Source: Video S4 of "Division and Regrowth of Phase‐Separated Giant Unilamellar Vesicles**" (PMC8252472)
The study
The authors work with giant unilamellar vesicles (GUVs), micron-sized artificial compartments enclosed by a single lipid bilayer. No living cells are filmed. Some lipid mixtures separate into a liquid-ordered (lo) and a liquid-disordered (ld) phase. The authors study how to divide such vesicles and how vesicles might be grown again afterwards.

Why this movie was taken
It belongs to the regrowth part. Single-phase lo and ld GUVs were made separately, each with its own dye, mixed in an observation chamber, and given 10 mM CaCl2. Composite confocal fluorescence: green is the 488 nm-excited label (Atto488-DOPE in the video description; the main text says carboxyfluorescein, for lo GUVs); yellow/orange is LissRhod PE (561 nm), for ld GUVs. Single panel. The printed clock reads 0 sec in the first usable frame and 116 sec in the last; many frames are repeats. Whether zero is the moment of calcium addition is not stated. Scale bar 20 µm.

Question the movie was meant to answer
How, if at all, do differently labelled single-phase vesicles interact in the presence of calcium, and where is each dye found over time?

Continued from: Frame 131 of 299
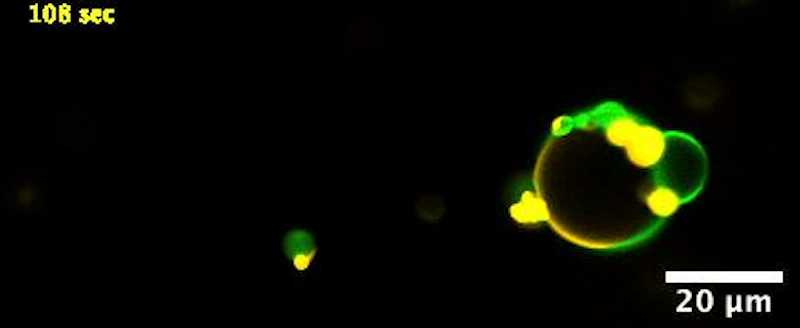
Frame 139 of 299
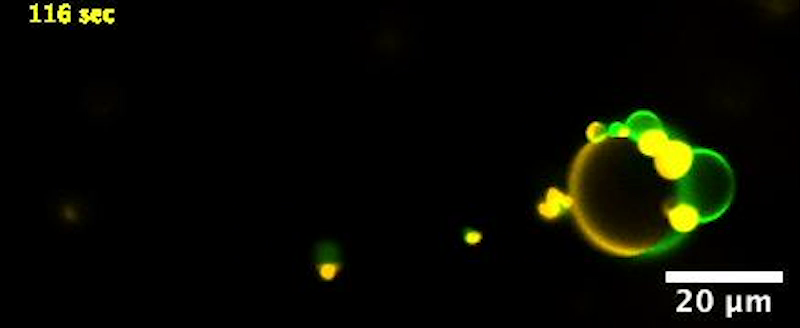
The large lo vesicle now seems to hold its acquired ld lipid in a domain rather than continuing to mix it in. From 108 to 116 s the border between LissRhod PE and lo label at its base keeps its place on the rim within about 1 µm and narrows from roughly 5 to 4 µm. At a few µm²/s, free diffusion should have blurred it over several micrometres, even with no further supply, so a phase boundary is the likelier reason. LissRhod PE still strengthens along the upper flank and in the small vesicle docked there, which suggests lipid exchange, although rotation or ld membrane coming into the section would look similar.

The "lumpier" lo membrane resolves into a separate docked vesicle with its own rounded outline, so it is not evidence of excess area from uptake. The fused partner's remnant shifts a few micrometres along the rim, while the other large partners nearly hold their places, and it looks smaller by 116 s as its lo haze disappears. It may be sliding and draining, or tilting out of view. The large vesicle's outline is down to about 22 µm as the section moves well off its equator, so growth remains unmeasurable.

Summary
Each synthetic cell is a compartment closed by a fluid lipid bilayer. Calcium can bridge such bilayers and help them fuse, letting a donor vesicle pass membrane to an acceptor. From 0 to 80 s, the large liquid-ordered (lo) vesicle carried docked lo and liquid-disordered (ld) partners on a rim that stayed lo-labelled. From 52 s, one partner sat behind a clear contact wall. Between 76 and 84 s its ld-rich band became irregular and both labels appeared around its outline, probably through lipid mixing, but the view shifted in the same step and the dense ld material was back by 96 s. LissRhod PE began to tint the large rim on one side of the contact at 96 s and on both by 100 s. By 104 s it had spread about 10 µm each way, while the partner became a compact remnant and the straight wall was lost. By 116 s LissRhod PE covered about half the visible free rim, and its border with lo-labelled membrane had sharpened, suggesting separate ld and lo domains. The later section replays these events.

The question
The movie answers this partly. Differently labelled vesicles adhere for tens of seconds, and at one contact ld lipid then appears in the large lo vesicle. LissRhod PE is confined to partners at 68-76 s (frames 57, 99), but lies in the large rim at 108 and 116 s (frames 67, 139); frames 65 and 123 show entry by 100 s. The lo label outlines membrane, so it behaves as a membrane label such as Atto488-DOPE rather than a lumenal dye, and it remains on the rim's other side. Full fusion and hemifusion both remain possible, because no open neck or content mixing is seen; in other calcium work, giant vesicles often mixed lipids without opening a pore (PMC13507246). Growth is not shown: the imaged outline shrinks from 26 to about 22 µm as the section leaves the equator from about 84 s. That drift also means that some changes in the partner and along the upper flank may be a change of level. Without a calcium-free control, calcium's role is not tested.

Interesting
1. Membrane joining was slow to start and selective: one contact visibly transferred lipid while other ld bodies stayed compact through 116 s. Joining, rather than docking, may be limiting, and an already mixed partner may fuse more readily. The selectivity is fairly clear; the cause is a guess. In another system, lipid mixing lagged contact by 23 to 150 s and was slower under tension (PMC7615193). Many pairs could be timed while varying calcium, tension and partner composition.

2. The LissRhod-rich arc covers half the visible free rim, yet the partner's outline had only about 10-15% of the large vesicle's membrane area. The arc probably includes much original membrane. In hemifused lo and ld vesicles, ld lipid entering the outer leaflet disordered the inner one beneath it (PMC10257014), so one leaflet's worth of donor could convert about twice its bilayer area. Folded donor lipid or the plane of section could also exaggerate the arc. I am moderately confident. Three-dimensional stacks and a phase-sensitive dye such as Laurdan would test this.

3. The lo label falls in two steps at the vesicle's base, by about a third or more at 100 s and about nine tenths at 104 s, as LissRhod PE arrives. A lo marker in hemifused vesicles also first halved and was then excluded (PMC10257014), but energy transfer to rhodamine would look similar, and a focus change may contribute. I cannot choose. Bleaching rhodamine should restore the lo label if energy transfer is responsible, and single-dye controls would test exclusion.

